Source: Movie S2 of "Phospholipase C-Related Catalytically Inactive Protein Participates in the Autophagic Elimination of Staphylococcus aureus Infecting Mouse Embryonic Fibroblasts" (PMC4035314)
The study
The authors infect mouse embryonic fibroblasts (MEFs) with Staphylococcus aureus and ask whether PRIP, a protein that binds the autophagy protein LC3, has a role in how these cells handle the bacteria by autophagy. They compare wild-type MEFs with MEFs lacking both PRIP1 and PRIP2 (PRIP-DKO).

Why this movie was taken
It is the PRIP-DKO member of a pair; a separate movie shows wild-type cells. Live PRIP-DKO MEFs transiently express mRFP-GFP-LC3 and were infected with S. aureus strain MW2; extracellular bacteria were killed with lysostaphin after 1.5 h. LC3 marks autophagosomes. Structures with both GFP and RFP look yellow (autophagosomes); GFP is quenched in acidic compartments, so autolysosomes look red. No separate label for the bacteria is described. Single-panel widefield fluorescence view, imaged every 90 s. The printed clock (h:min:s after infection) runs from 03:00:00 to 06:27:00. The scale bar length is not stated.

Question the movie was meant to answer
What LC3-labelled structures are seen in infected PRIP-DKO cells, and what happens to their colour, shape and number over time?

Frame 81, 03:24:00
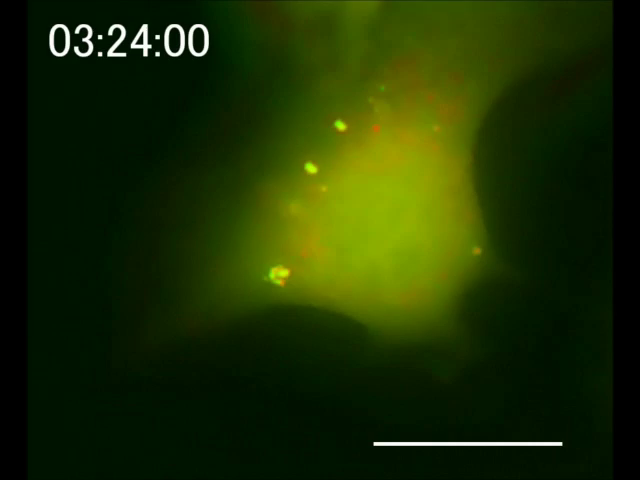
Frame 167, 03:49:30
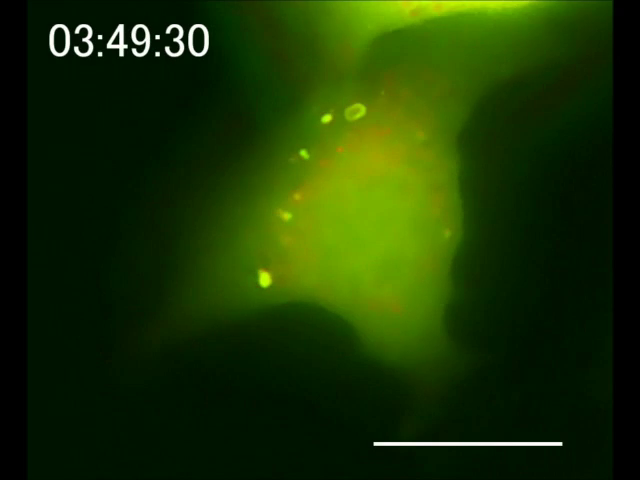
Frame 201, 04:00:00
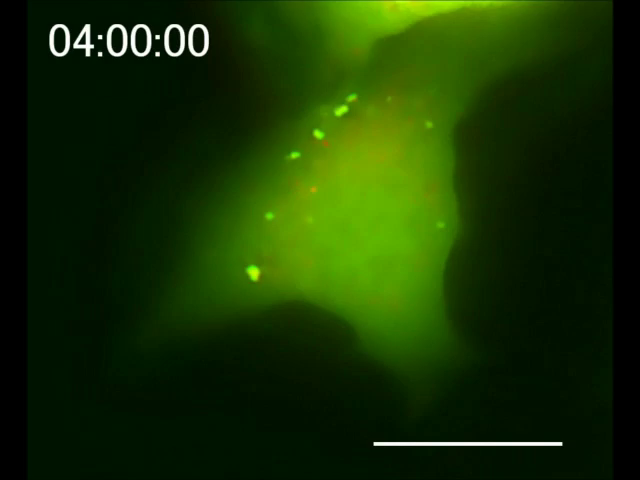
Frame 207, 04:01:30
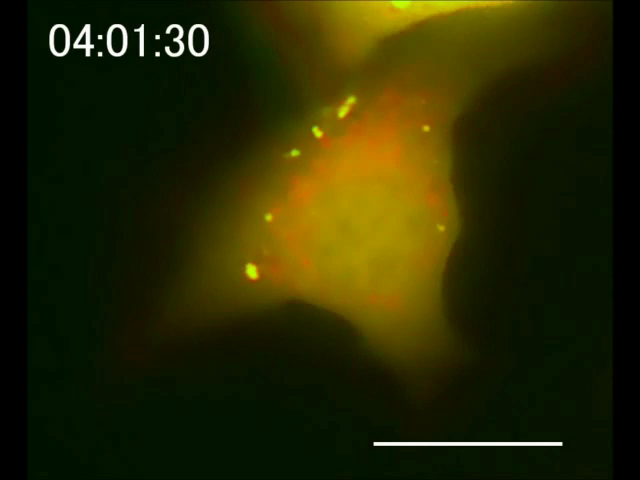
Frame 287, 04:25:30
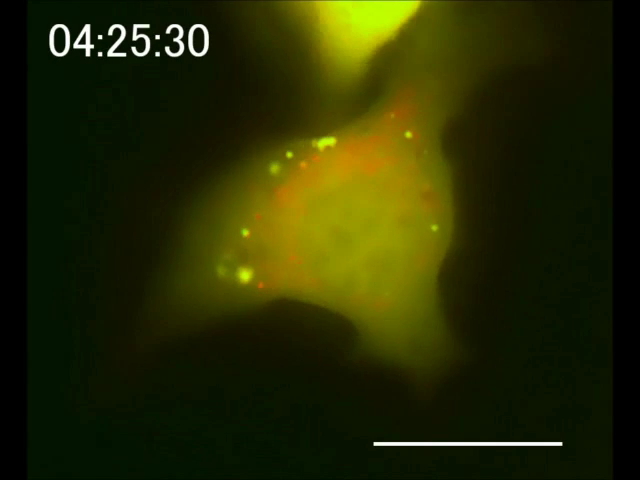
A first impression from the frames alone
Four LC3 rings condense, but every product keeps GFP, so condensation is uncoupled from acidification. Seen: rings condense into compact bodies by 03:24, 04:00, 06:00 and 06:19:30. All stay GFP-positive for as long as they can be followed, the first body for more than two hours, while small mRFP-only spots elsewhere show that quenched reporter can exist in this cell. Established: GFP of the tandem reporter is quenched in acid and mRFP resists it. Inference: loss of the open lumen occurs without effective acidification, through failed lysosome fusion, a toxin-leaky membrane, or LC3 confined to the cytosolic face, where it would not report luminal pH at all. According to the earlier summary, a wild-type ring lost GFP soon after condensing, which makes this the main genotype lead, although other wild-type rings kept GFP.

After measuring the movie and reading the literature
Collapsed bacterial vacuoles stay green in PRIP-lacking cell
In one infected mouse cell lacking PRIP, 4 of 4 collapsing LC3 rings left bodies that kept the acid-sensitive green signal while followed (about 115, 55, 27 and 7 minutes), but 2 of 3 rings in the one normal cell also stayed green after collapse, so the feature is not specific to the mutant and the slow loss of green is already in the paper.

The first reader saw LC3-coated rings in an infected PRIP-DKO fibroblast collapse into compact bodies that never lose GFP, and inferred that condensation is uncoupled from acidification, with genotype as the main lead.

What the movie cannot test comes first: there is no luminal pH dye, lysosome marker, rescue or toxin control, so acidity, fusion and PRIP as cause are all inferred. The one available test, the wild-type movie, goes against a genotype-specific reading.

The collapse is real. Ring 1 crumples at 03:24, ring 2 opens and clumps by 04:00, ring 4 collapses at about 06:00; ring 5 flattens only minutes before the end. In 4 of 4 cases, all in one cell, the bodies keep GFP while followed: about 115, 55, 27 and 7 minutes. Only two outlast the longest secure wild-type follow-up, about 30 minutes. Body 1 kept a GFP share of 0.45-0.60 to 05:22, while the same disk on a wild-type ring fell from 0.57 to 0.16 and then zero. Clipping, flicker and two rescalings make this a yes/no result. After 05:20 body 1 spreads against a neighbouring ring, leaving fragments. Body 2 fades in both colours without a red phase.

'Every product keeps GFP' is too strong: a red-dominant spot appears beside body 1 at about 04:08, just after a small bump on that side, and red dots stay nearby. It could be shed material or a lysosome.

In the single wild-type cell, 2 of 3 rings also stay GFP-positive after collapse: A for about 30 minutes, C for at least 13. Neither has a proved red fate: A is lost after a jump, C fades in both channels and the red body near it is 48 pixels away. Only ring B clearly reddens as it collapses. A GFP-bright wild-type dot lasts over 75 minutes. Collapse before GFP loss is therefore not a knockout trait, and a difference in duration rests mainly on body 1. The wild-type cell does have many more red-only puncta, one cell each.

The slow yellow-to-red change without PRIP is the paper's own result (Fig. 4, 8 samples per genotype, with fixed-cell and LysoTracker counts). Body 1 is visible, unmarked, in Fig. 4A. The paper leaves out the collapse and its order.

Delayed maturation remains the best account (about 60%). Cytosol-facing LC3 on opened or leaky remnants is a serious rival, since rings open first and non-acid LC3-positive S. aureus phagosomes are established, and LC3 separates from acidification in mycobacterial vacuoles.

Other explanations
(a) LC3 on the cytosolic face of single-membrane or ruptured remnants, so GFP cannot report luminal pH: about 40% as a contributor. FOR: rings open into a C shape before collapse in both cells; DKO body 2 and WT body C fade in both channels. AGAINST: WT ring B turns fully red, so luminal LC3 occurs. Needs a luminal dye or membrane-damage marker; not available.
(b) Toxin-leaky vacuole: about 25%, overlapping (a). FOR: alpha-haemolysin-dependent LC3+ LysoTracker-negative phagosomes. AGAINST: the WT cell had the same strain and at least one ring turned red. Needs toxin mutant.
(c) Bleed-through or display scaling: about 5%. Red-dominant dots coexist in the same frames; GFP survives the scaling jumps.
(d) Focus change mimicking collapse: under 5% for rings 1, 2, 4; about 25% for ring 5.
(e) Cell-to-cell variability rather than genotype: about 35% for the condensed bodies, since it is 1 cell each and 2 of 3 WT rings behave alike. Fig. 4B-C (8 per genotype) lowers it for yellow duration overall, not for condensed bodies.

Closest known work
Nearest: PMC4035314 (opened), same movie and reporter, reports prolonged GFP+ period. Left as new: only the collapse and that it precedes GFP loss, in 4 DKO and 2 of 3 WT rings.
PMC8078660 (opened, passages): S. aureus in zebrafish neutrophils in spacious RFP+GFP+ non-acid LC3 vacuoles, tight acidified vesicles when NADPH oxidase is lost. Same: LC3 without acidification. Differs: cell type, no PRIP, no collapsed GFP+ bodies in passages read.
PMC11731705 (opened, passages): M. tuberculosis vacuoles, LC3 and acidification mutually exclusive live. Differs: pathogen, macrophage, GFP-LC3 plus dye.
PMC5632962 (opened, passages): cites alpha-haemolysin-dependent LC3+ LysoTracker-negative S. aureus phagosomes. Differs: tubules, not collapse.
PMC8013776 (opened, passages): states maturation of S. aureus autophagosomes is blocked.
PMC3399381, PMC2777386: abstract openings only, not opened.

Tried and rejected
Local-median background tracking gave ratio artefacts and one run timed out; replaced by a plane-fit annulus (27) and a fixed disk (33). Automatic WT tracks drifted onto red spots or empty cytosol (27), so WT bodies were re-measured at hand-read positions. Normalising to cytosolic red/green was dropped because of red decline, display jumps and clipping (13, 17). Extremes at DKO 513, 631, 655 and WT 187, 197 are flicker or channel-timing artefacts. 'More than two hours' kept only for fragments; secure identity is about 115 min. Genotype-specific uncoupling rejected. My earlier reading that WT bodies A and C turn red within 20-35 min is withdrawn: their fates are not secured.

